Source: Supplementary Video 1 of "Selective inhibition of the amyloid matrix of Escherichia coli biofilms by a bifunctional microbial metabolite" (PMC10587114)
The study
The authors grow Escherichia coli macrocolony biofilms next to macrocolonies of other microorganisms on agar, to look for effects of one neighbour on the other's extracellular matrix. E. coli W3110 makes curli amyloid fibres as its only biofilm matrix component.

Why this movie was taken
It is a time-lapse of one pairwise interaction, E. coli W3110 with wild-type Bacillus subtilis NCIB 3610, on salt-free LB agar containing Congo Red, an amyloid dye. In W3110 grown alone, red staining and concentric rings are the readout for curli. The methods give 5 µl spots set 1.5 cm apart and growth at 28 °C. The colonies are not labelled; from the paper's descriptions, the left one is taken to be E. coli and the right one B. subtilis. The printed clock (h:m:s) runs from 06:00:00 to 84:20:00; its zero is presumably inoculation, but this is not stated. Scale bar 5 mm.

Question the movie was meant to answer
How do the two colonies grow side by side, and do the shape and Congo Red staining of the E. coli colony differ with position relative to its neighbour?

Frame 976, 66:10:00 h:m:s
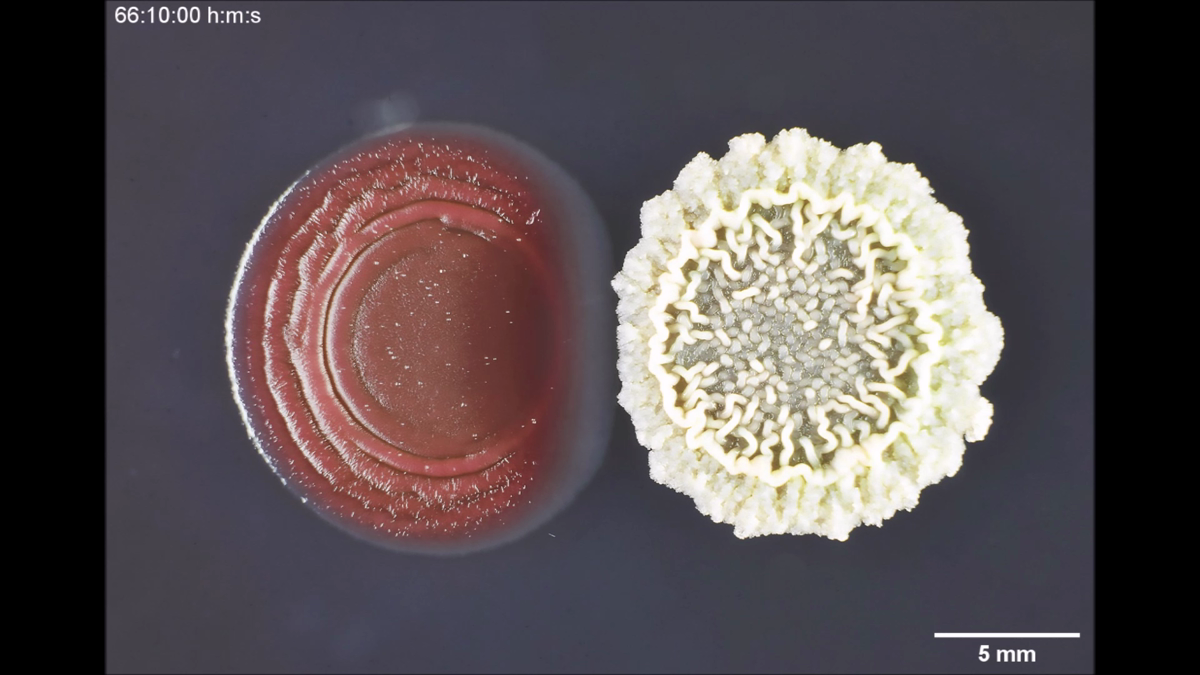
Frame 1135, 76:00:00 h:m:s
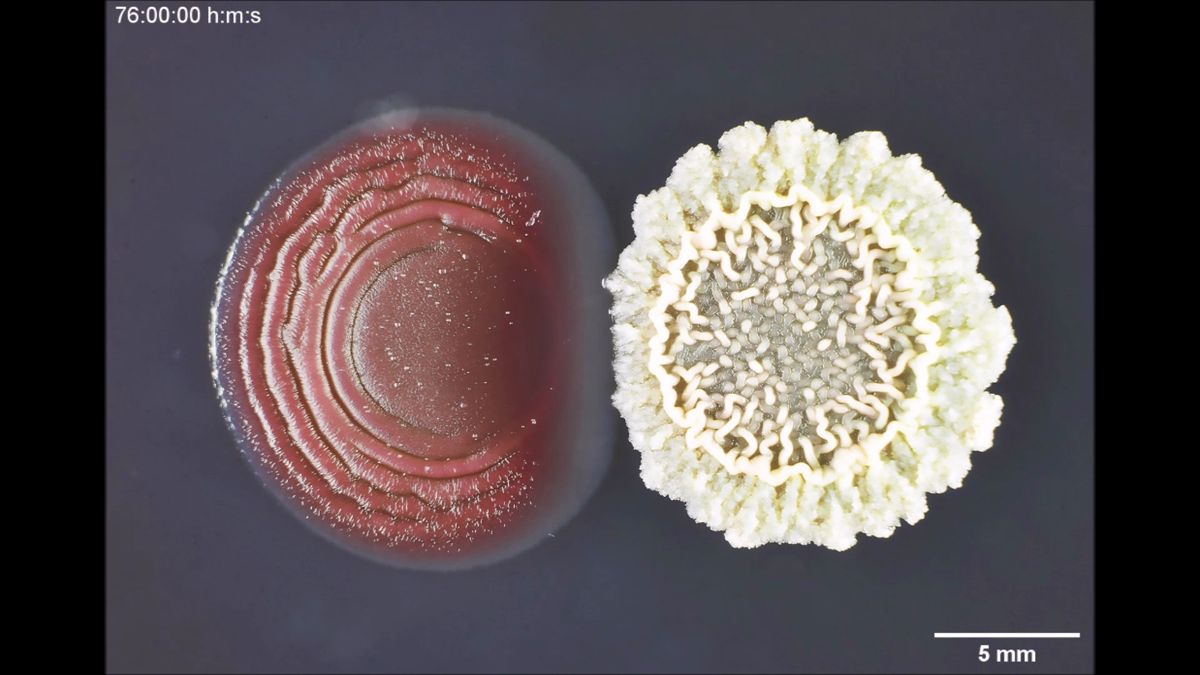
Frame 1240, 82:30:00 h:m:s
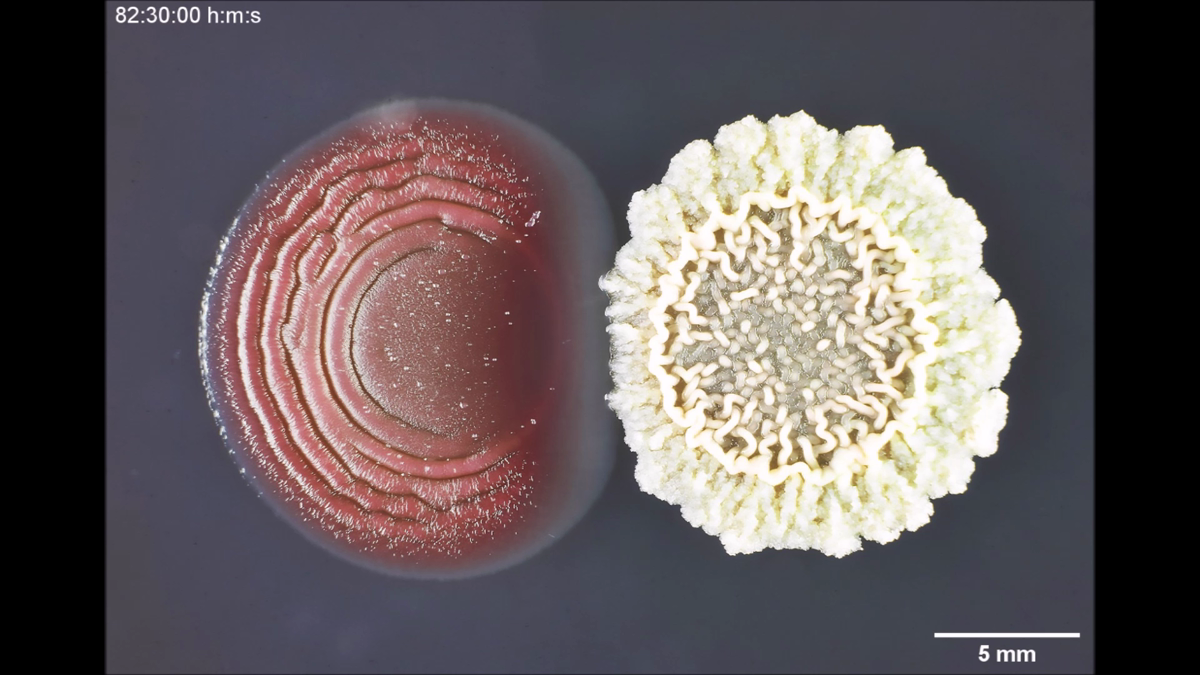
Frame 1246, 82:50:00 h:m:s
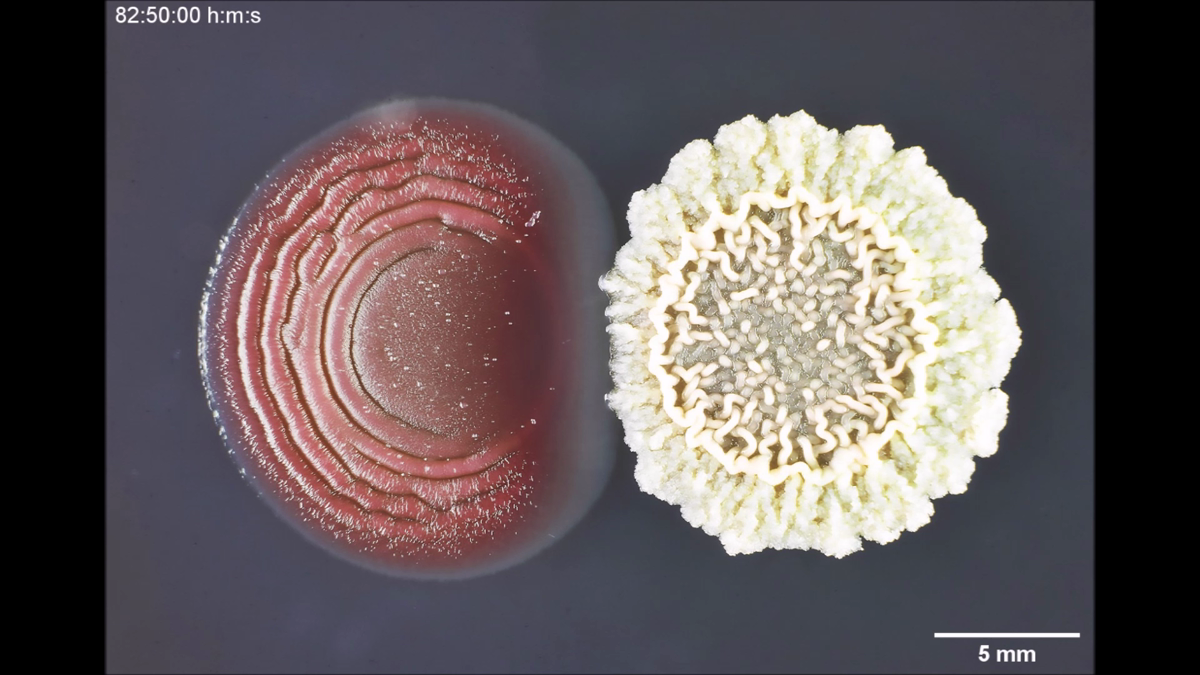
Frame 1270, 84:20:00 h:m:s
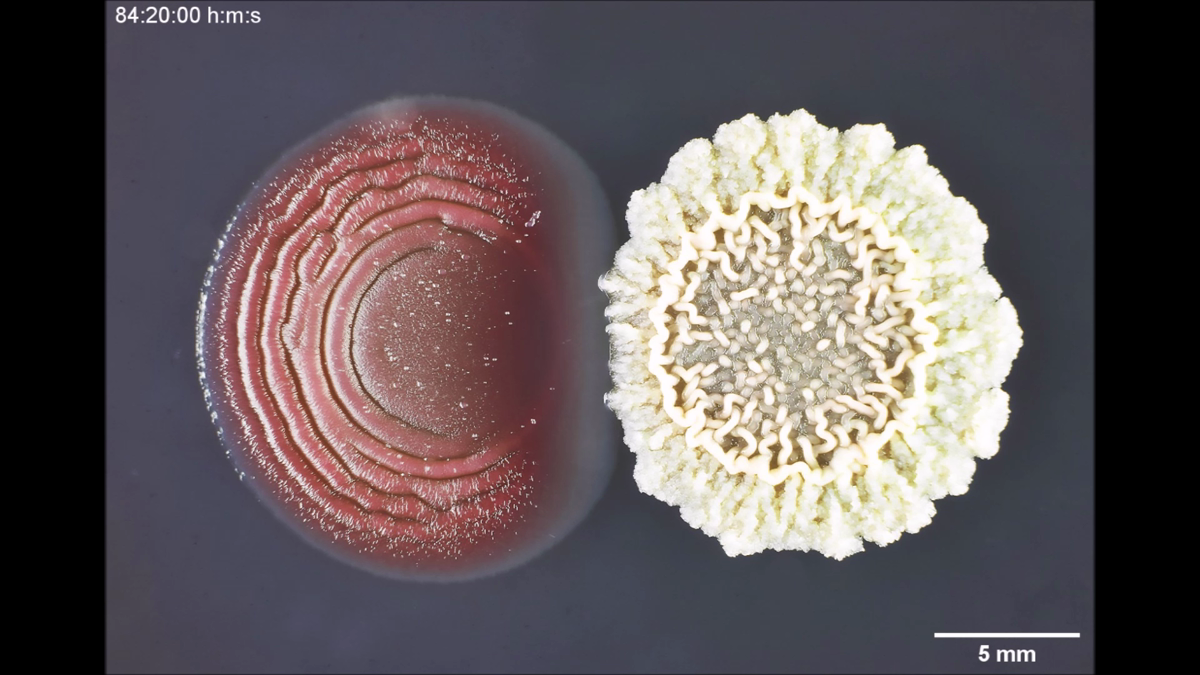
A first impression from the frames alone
Already stained E. coli biofilm later loses redness and turns purplish. Frames: the near old rim stained together with the rest by 17 h and stayed deep red for about 40 h. From about 60 h a dull, purplish band forms there with a smooth border, while the flanks of the same rim keep their hue. Inference: blocked new synthesis alone would leave old fibres in place, so mature curli may be degraded or masked, the dye may be displaced, or local pH may change its binding or colour. Overall contrast also becomes hazier late in the movie, but a general lighting shift should not select the near arc.

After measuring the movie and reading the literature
Stained biofilm beside a rival later dims
In one movie of one colony pair, the old rim of an E. coli biofilm facing a Bacillus subtilis colony stained at first like the rest, then from about 58 hours became darker and less red than the sides of the same rim, but redness also fell in the middle of the colony and the purple tint is mostly shared with the whole picture.

The tests that would settle a cause are missing. There is one movie of one colony pair, with no E. coli-alone or bacillaene-mutant time-lapse and no pH or CsgA measured over time.

E. coli on Congo Red agar reddens as it makes curli. Beside B. subtilis the facing edge stays pale, which the authors attribute to bacillaene blocking curli assembly. The first reader noticed that the old rim facing B. subtilis, already stained, later dims and turns purplish. Blocked synthesis alone should leave old fibres in place.

Part of this holds. At 17 h near and side footprints have the same colour. The near side lags from about 22 h and plateaus lower (redness 50 against 70 at 44 h). From 58 to 83 h the near rim falls from 47 to 31.5, the side rim from 67 to 64. After subtracting agar drift, 5 of 5 sectors within 30 degrees of the axis lose 20-27%; at 90 degrees one loses 4% and one gains 3%. Bare agar at the same distance from B. subtilis loses 3.5-5.8 in 4 of 4 sectors, about a third of the near-rim loss.

Several measurements go against a simple local loss. In the footprint, redness falls about as much in the colony centre, top and bottom as near B. subtilis. The near side differs because its red channel falls; elsewhere red holds or rises and green and blue increase. One sector at 75 degrees loses 15%. The side rim loses 7-10 units, not 3, if the plain median is used. The purple tint is mostly a bluish drift shared with agar and side rim, in images batch-adjusted in Photoshop.

So what is seen is a near rim that stains, stalls, then darkens and loses redness. Why is untested. The layer does not bleach to the pale colour of the curli-less mutants, which argues against plain stripping of fibres or dye. I favour an optical or physicochemical change: a smooth film that scatters less, perhaps with weaker dye binding at higher pH. Image processing is a serious rival. Fibre removal is possible; low CsgA in interaction-zone biomass would fit, but that blot has one time point and samples mainly the pale edge.

The paper's stills show the same end state, absent beside bacillaene-deficient B. subtilis, and pale crescents inside the spot. They cannot tell never stained from stained then lost. The nearest paper I opened is the source itself; only the time order is left as new. Seven searches found no match.

The deciding experiment: wild-type or pksL B. subtilis beside a 48 h E. coli colony, fixed exposure, a pH indicator, and CsgA blots of colony plus agar over time.

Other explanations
(a) Lighting, haze and image processing: about 30%. For: images were batch-adjusted; bare agar loses 3.5-5.8; centre and side footprints lose as much redness as the near footprint; much of the hue shift is global. Against: the near rim loses about three times the agar control at equal distance, and its R falls where the centre's holds. 

(b) Removal or disassembly of existing fibres, or stripping of their dye: about 12%. For: partial gradient towards B. subtilis; low CsgA in interaction-zone biomass (Fig. 6a). Against: that blot has one time point and its box is mainly the pale edge; the paper shows block of assembly only; no net paling; gradient not clean (+75 sector). 

(c) Azo-dye breakdown by B. subtilis: about 4%. For: a dye-decolorizing B. subtilis exists (PMC4786661, abstract only). Against: no colourless halo; agar loses less close to B. subtilis (0.1-4.4 at 10-25 px) than further out (3.5-5.8). 

(d) Overgrowth or thickening by unstained E. coli: about 4%. For: the zone outside the rim gets brighter and greyer. Against: at and inside the rim the film darkens.

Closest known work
Nearest, opened: PMC10587114 (the source). Same: colonies, pale edge, dull red band at 3 days. Left as new: only the time order in its own movie, that the near old rim stains first and later darkens and loses redness (1 pair). 

PMC4618944 (opened at passages): Congo Red binding to isolated curli decreases from pH 6 to 9.5 (Kd 2.8 uM); in vitro, no neighbour, no time-lapse. 

PMC12388453 (opened at passages): serrapeptase disperses pre-formed E. coli biofilms and lowers Congo Red-measured amyloid; a purified enzyme in liquid culture, not a neighbouring colony. 

PMC9769773 (opened by term search only, no match): by its abstract, bacillaene-dependent antagonism of B. subtilis against Salmonella growth and biofilm. 

PMC7035420 (abstract only): anti-curli antibody disrupts Salmonella biofilms. PMC4786661 (abstract only). 

No report of stained macrocolony curli later losing redness beside B. subtilis was found in 7 searches of open papers.

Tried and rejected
Rejected: 'purple' as a specific sign (agar and side rim shift the same way). Rejected: a sharp 60 h start (lag from about 22 h, darkening from about 44 h). Rejected: redness loss as specific to the near footprint (centre, top and bottom lose as much). Rejected: a strictly graded loss (+75 degree sector). Far rim not used as reference, as glare raises all channels after 50 h. The side rim is an imperfect reference: its rings move outward past the fixed mask and its loss depends on pixel choice. One angular analysis returned no output and was rerun. A left-agar control fell in the black border and was discarded. No duplicated frames.

